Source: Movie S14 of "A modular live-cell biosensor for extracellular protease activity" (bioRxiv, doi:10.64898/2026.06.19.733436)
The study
The authors build eNRGies, genetically encoded sensors for proteases acting outside the cell. mEGFP sits outside the plasma membrane and FusionRed (FR), with a nuclear localisation signal, sits inside. By design, a protease cuts off mEGFP, then γ-secretase cuts within the membrane to free FR. The TGFα-site version is intended to report the cell-surface protease ADAM17.

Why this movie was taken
It tests the sensor in MCF10A human breast epithelial cells. Seven conditions are shown, labelled site - pretreatment - stimulus. Row 1: no-site control sensor, DMSO (left) or PMA (right). Row 2: TGFα site, DMSO or PMA. Row 3: left blank; right, MEK inhibitor then PMA. Row 4: γ-secretase inhibitor DAPT then PMA (left); ADAM17 inhibitor TMI then PMA (right). Each has an overlay (mEGFP cyan, FR magenta), mEGFP alone and FR alone. PMA (100 nM), used as an ADAM17 activator, or DMSO is added at 0 min; inhibitors went on 1 h before imaging. Spinning-disk confocal, -10 to 340 min, about 5 min per frame. Scale bars 20 µm.

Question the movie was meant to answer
Where are mEGFP and FR in the cells over time, and does this differ with cleavage site, stimulus or inhibitor?

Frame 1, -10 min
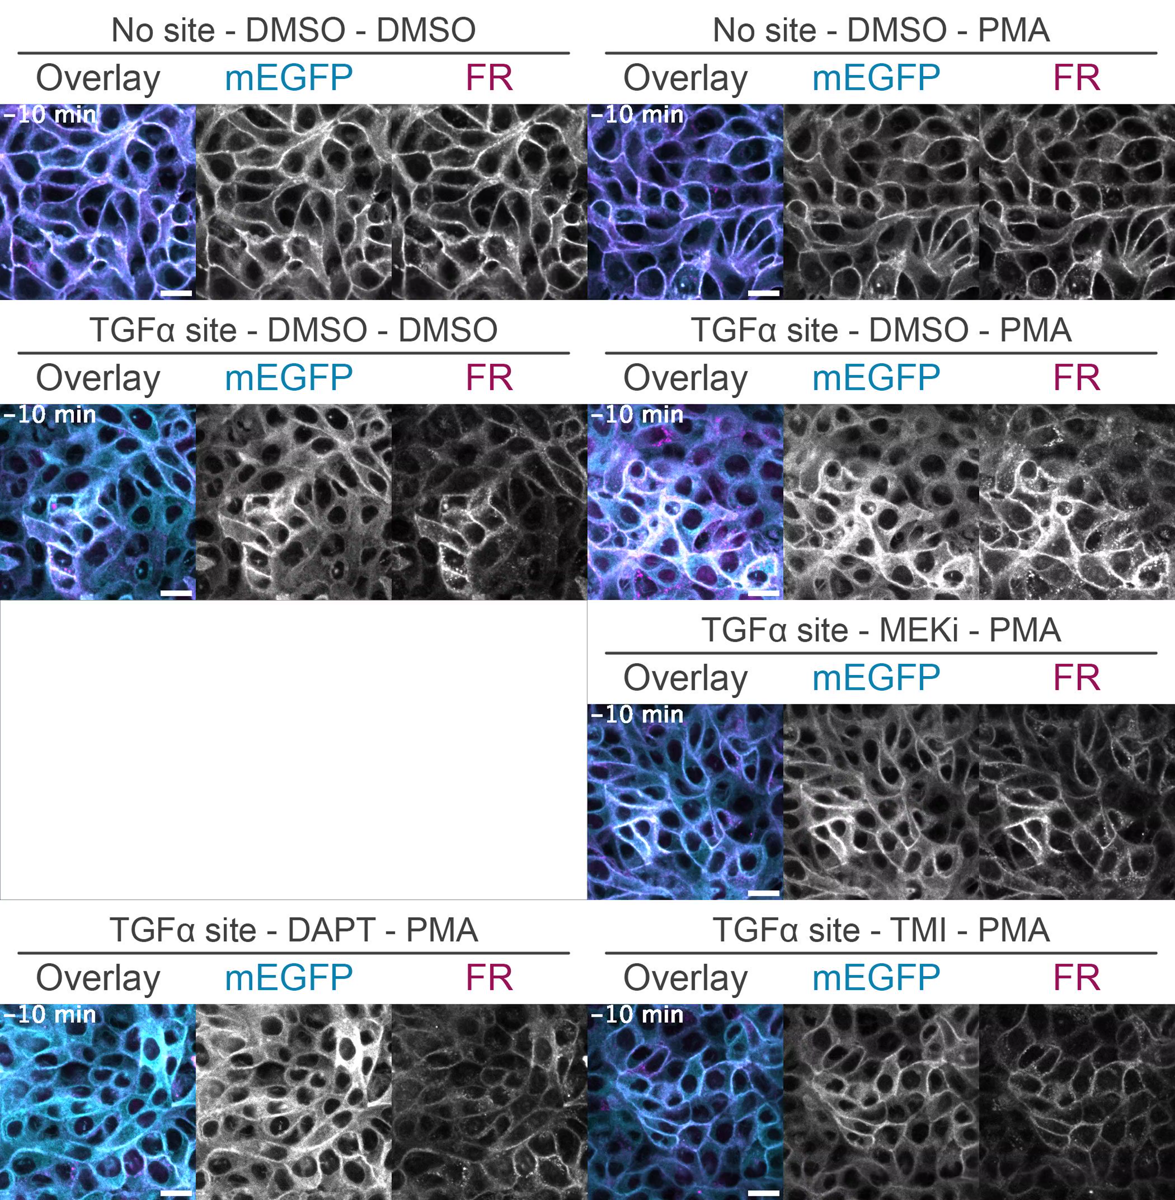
These MCF10A cells form a packed epithelial sheet, and each carries a sensor spanning its plasma membrane, with mEGFP outside and FR inside. ADAM17 normally sheds growth factors such as TGFα from the cell surface, and in other work PMA promotes this shedding through PKC, partly via MAP kinases such as ERK acting on ADAM17's partner iRhom2 (PMC5656746). A cut at the TGFα site should release mEGFP. γ-Secretase should then cleave the remaining stub, so FR can enter the nucleus. The inhibitors test each step: TMI the first cut, DAPT the second, and the MEK inhibitor the signal upstream. The no-site sensor tests whether PMA moves the fluorophores without the cleavage site.

Before PMA, most of the sensor appears uncut: mEGFP and FR both outline the cell borders, and most nuclei are dark in both channels. Faint FR in some nuclei of the TGFα-site cells awaiting PMA may reflect slight basal cleavage. The mEGFP haze around nuclei is probably sensor still in the secretory pathway, where mEGFP would fold before FR matures, and FR puncta are probably endosomes or lysosomes. Expression varies strongly between neighbours, so each cell's later redistribution is more informative than its brightness. The MEK inhibitor, DAPT and TMI have already acted for about an hour, so those fields are not untreated baselines.

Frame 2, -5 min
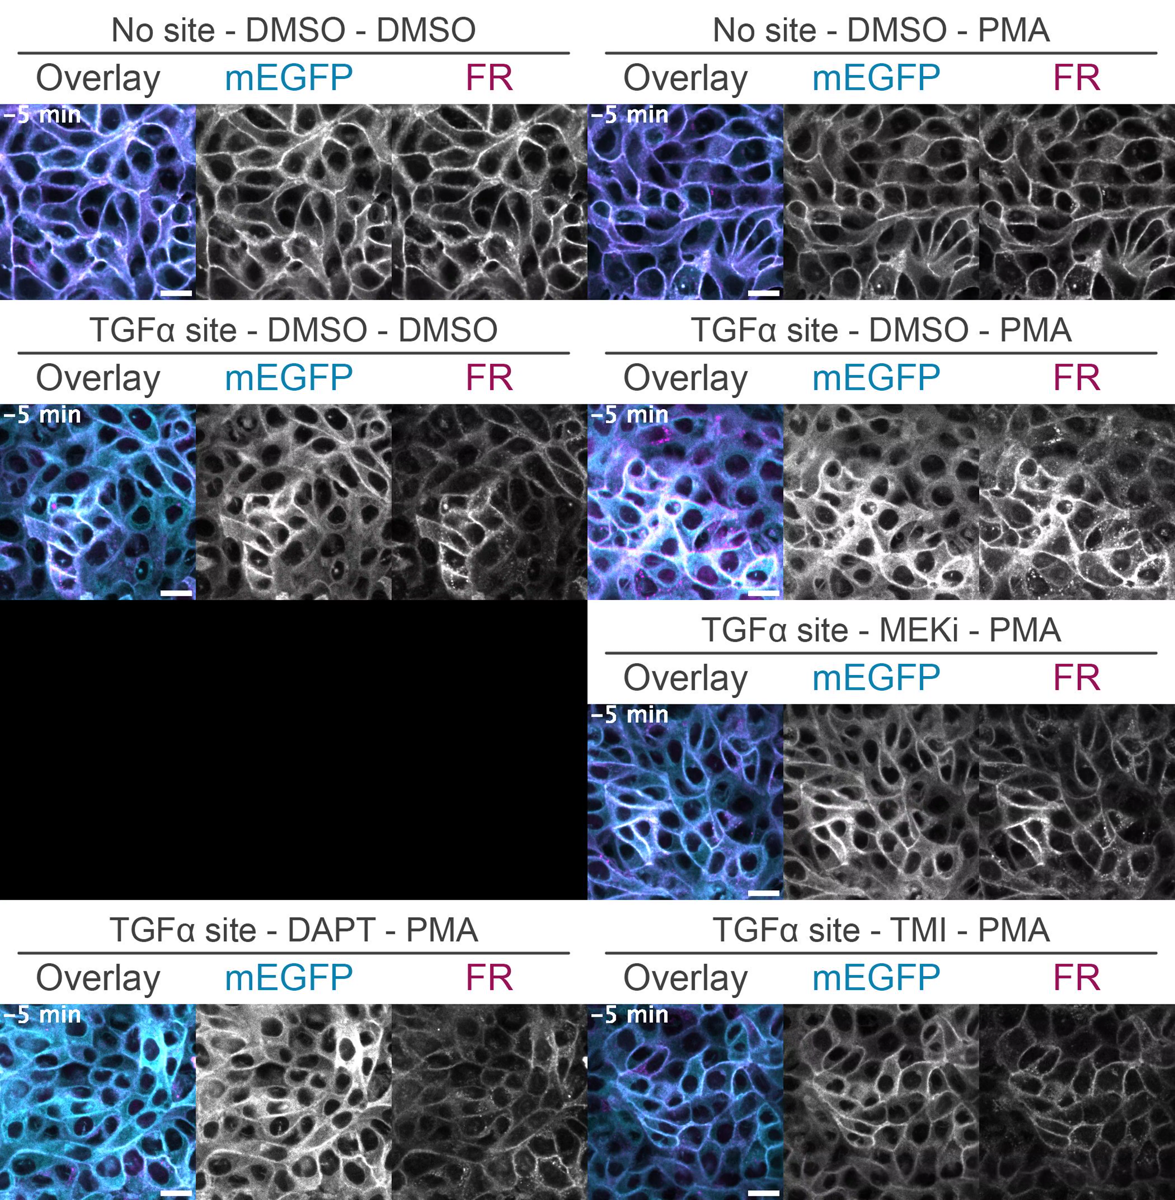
The sensor's distribution is at or near steady state in the five minutes before PMA. In all seven conditions mEGFP and FR still trace the same cell borders, and neither visibly leaves the membrane. Nuclei look as they did before, including the faintly FR-positive ones among the TGFα-site cells awaiting PMA, so any basal cleavage is too slow to register over this interval. Delivery of new sensor to the surface is probably balanced by endocytosis and slow shedding, though five minutes is too short to rule out gradual drift.

The neighbours also keep their contacts and their relative expression levels, which makes it possible to follow individual cells once PMA arrives. The DAPT, TMI and MEK-inhibitor cells are equally stable, but this does not yet show that any inhibitor works, because ADAM17 has not been stimulated.

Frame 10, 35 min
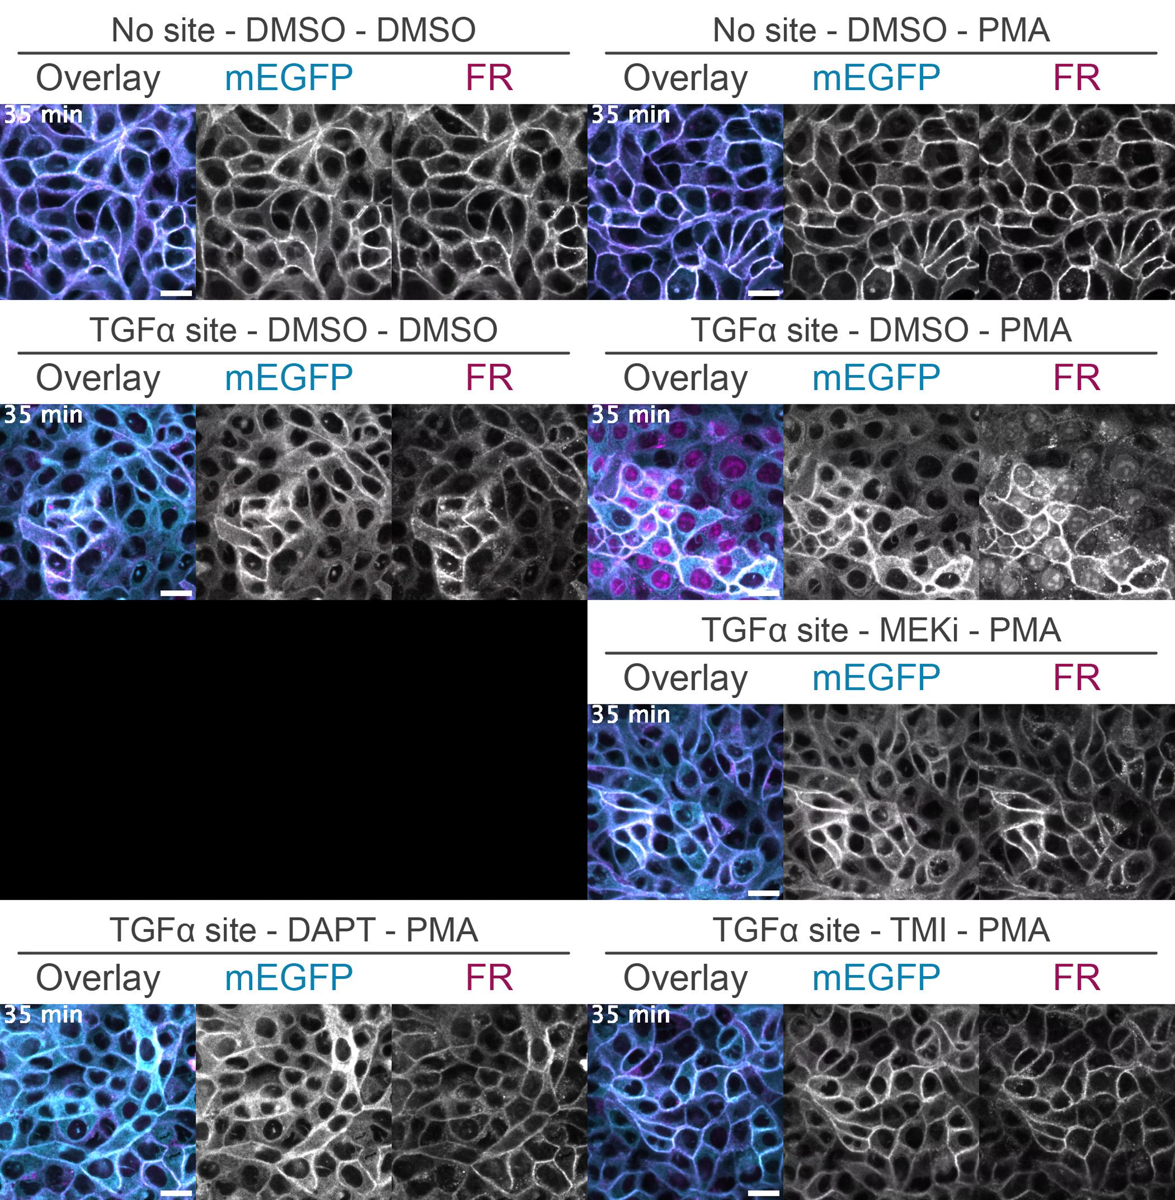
The TGFα-site cells given PMA alone are now cutting the sensor and sending FR into their nuclei. FR becomes detectable in some nuclei about 10-15 minutes after PMA and keeps building to 35 minutes, already brightest in nucleolus-like spots, while the same nuclei stay dark for mEGFP, so FR has separated from mEGFP. This fits ADAM17 cutting outside, γ-secretase freeing FR, and its localisation signal driving import. Strong expressors still show FR and mEGFP at their borders, probably because uncut sensor remains and new sensor keeps arriving.

PMA-treated no-site cells keep FR at their borders, as do TGFα-site cells given DMSO, so release needs both site and stimulus. PMA does change the no-site sheet, though: its borders sharpen equally in both labels, while the DMSO sheet does not change. Cells there have probably straightened their side walls, a PMA effect on shape that needs no cut, although focus could contribute.

TMI and DAPT also keep nuclei largely dark, supporting both cleavage steps, though continued mEGFP at DAPT-treated borders leaves the first cut there unproven. MEK-inhibited cells show little nuclear FR, suggesting that rapid ADAM17 activation needs MEK-ERK signalling; a delayed response remains possible.

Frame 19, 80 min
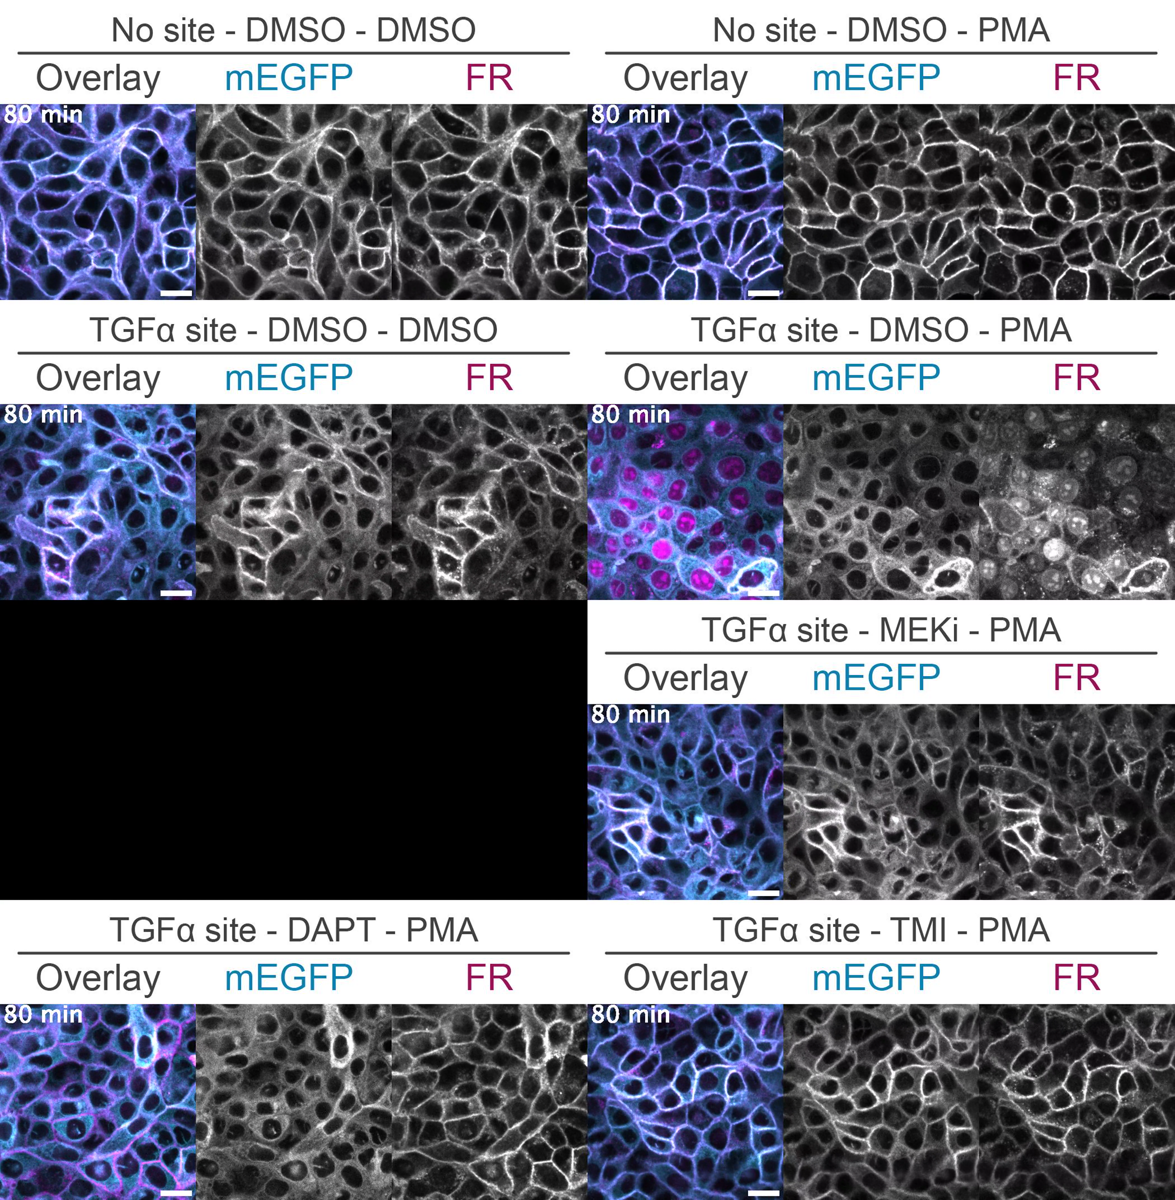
The DAPT-treated cells now separate the two cuts and settle the first one, left unproven at 35 minutes. mEGFP fades from most of their borders, mainly after about 50 minutes, while FR still outlines the cells and nuclei stay largely dark. ADAM17 has evidently shed the outer domain, but without γ-secretase the FR-bearing stub stays in the membrane. The remaining mEGFP haze inside cells is probably uncut sensor in the secretory pathway.

With γ-secretase active, the TGFα-site cells given PMA lose both fluorophores from most borders. Their nuclear FR climbs to a plateau at about 45-70 minutes and has just begun to slip by 80. Cleavage has therefore outpaced delivery of new sensor, and release is no longer outrunning FR loss. One very strong expressor keeps both labels at its edge, perhaps because it carries more substrate than its ADAM17 can process.

TMI-treated cells not only retain both labels at their borders but gain them, FR more than mEGFP, placing the block before mEGFP release and suggesting that uncut sensor is accumulating. MEK-inhibited cells mostly keep both labels too, so no clear delayed response has appeared. The no-site controls and the TGFα-site cells given DMSO remain largely uncut.

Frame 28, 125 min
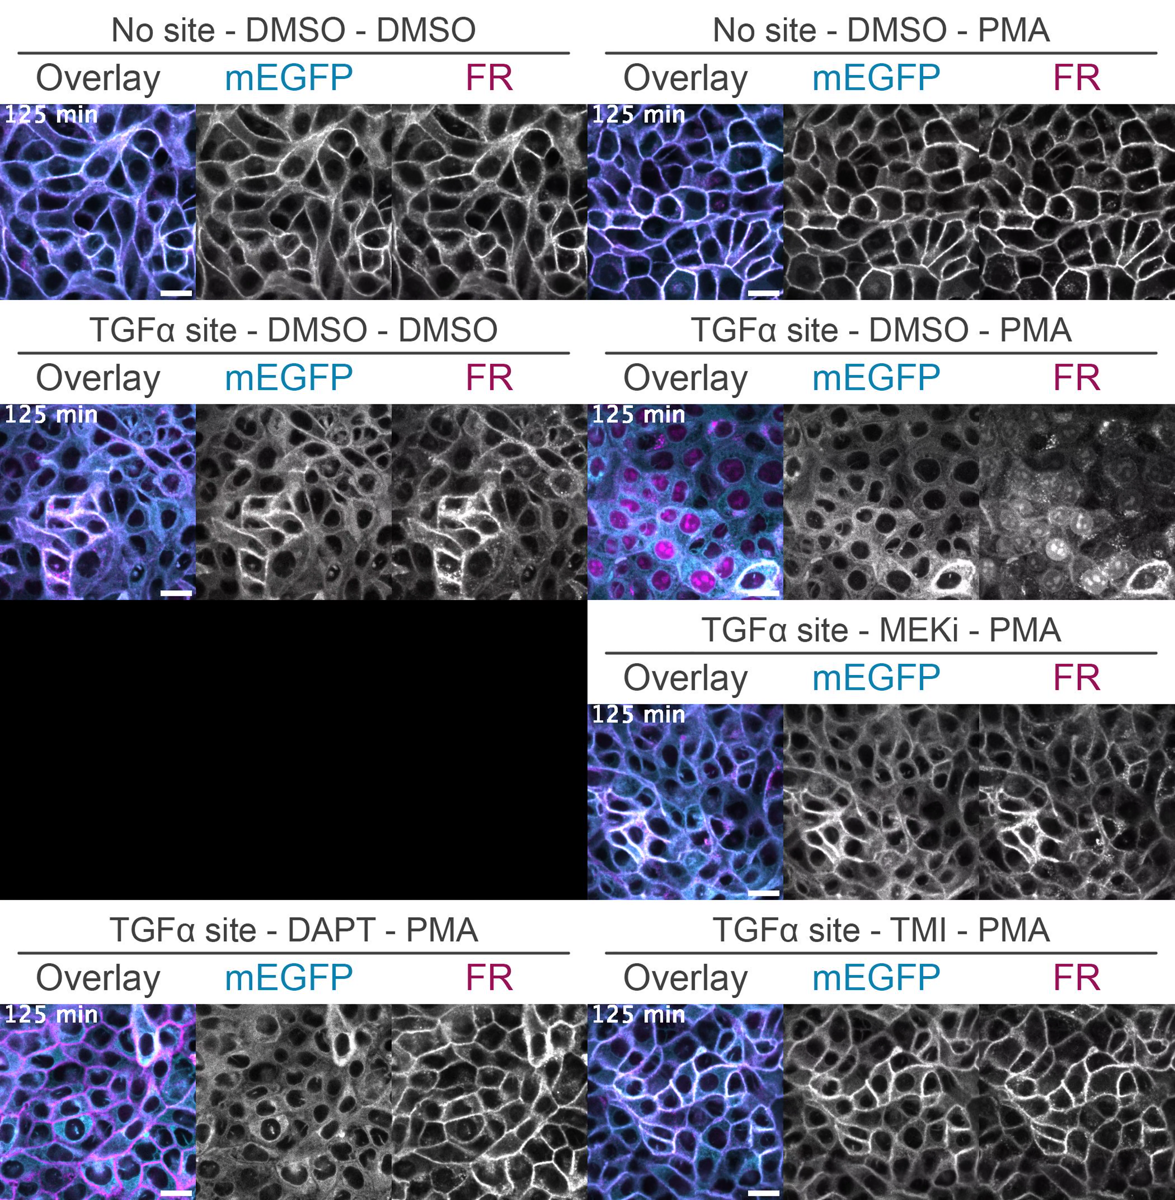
The TGFα-site cells given PMA alone have passed their nuclear FR peak: FR fades gradually from most nuclei, while mEGFP stays absent from most borders. Lost surface mEGFP suggests that ADAM17 is still active. More likely than a stop in cutting, the first wave used up the stored surface sensor, so FR release is now limited by new delivery and falls below FR turnover. Bleaching could contribute, but FR persists at borders in the other fields, though sensor delivery could mask bleaching there. The nucleolus-like FR spots seen since the first wave persist as the rest of the nucleus dims, perhaps because the basic localisation signal binds RNA. The strongest expressor still keeps both labels at its edge.

DAPT-treated cells show the opposite FR trend: their borders become more strongly and continuously FR-positive as mEGFP stays low there, so uncleared stubs are probably accumulating. TMI-treated borders gain FR about as fast, but together with mEGFP. It is the loss of mEGFP under DAPT, not the FR rise alone, that marks its border FR as cut stubs. DAPT-treated nuclei remain largely dark.

MEK-inhibited and TMI-treated cells still carry both labels at their borders, so neither block is visibly failing by two hours. The no-site cells hold steady. In TGFα-site cells given DMSO, FR creeps up as mEGFP slips slightly, without clear nuclear release.

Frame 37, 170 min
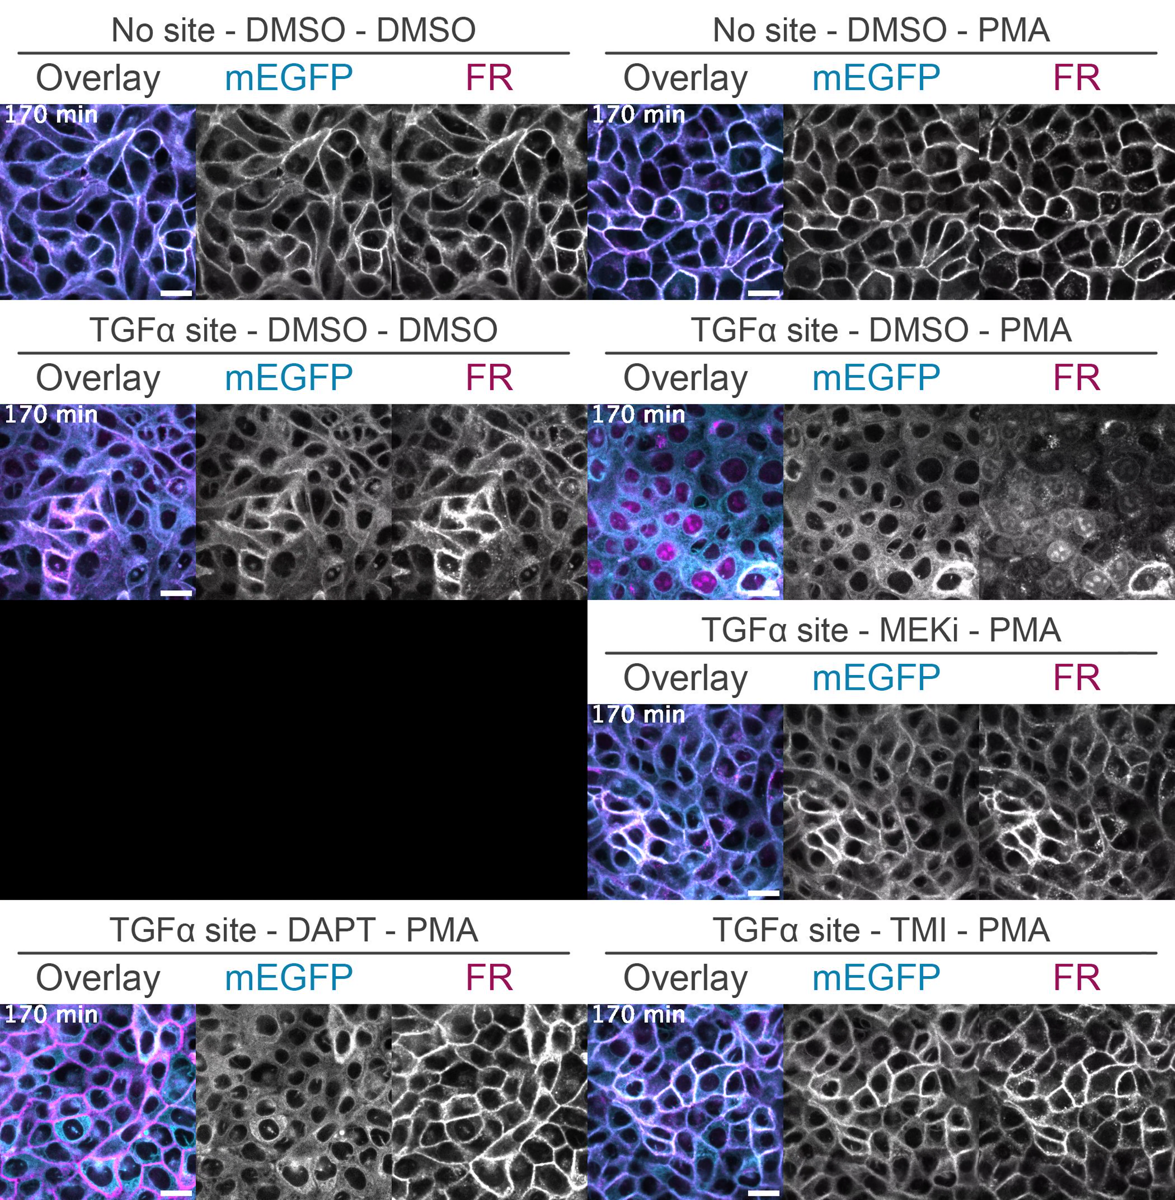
The PMA-treated TGFα-site cells have moved into a low-output state: shedding appears to continue, but less FR reaches the nuclei. FR fades slowly from most nuclei between 125 and 170 minutes, and the remaining signal is mainly in the lower, stronger expressors, some of it still in nucleolus-like spots. mEGFP does not return to most borders, although the haze inside these cells brightens slightly, so sensor is probably still being made.

DAPT-treated cells support this reading. Their FR borders remain strong and look somewhat thicker while mEGFP stays low, as expected if new sensor is delivered and ADAM17 cuts it nearly three hours after PMA. Slow stub turnover or late FR maturation could contribute. Even their strong expressor near the top edge seems to be losing surface mEGFP, suggesting a slow cut of a large pool.

TMI-treated borders keep strengthening in both labels and MEK-inhibited cells keep both, so neither block visibly weakens. In TGFα-site cells given DMSO, FR strengthens while mEGFP dims. The no-site DMSO cells lose a similar share of mEGFP, so bleaching may explain that half.

In the no-site DMSO sheet, neighbouring cells are entering mitosis. By 165-170 minutes one has lost its dark nucleus and shows a dark bar across its middle, probably the metaphase plate, as small gaps open beside it.

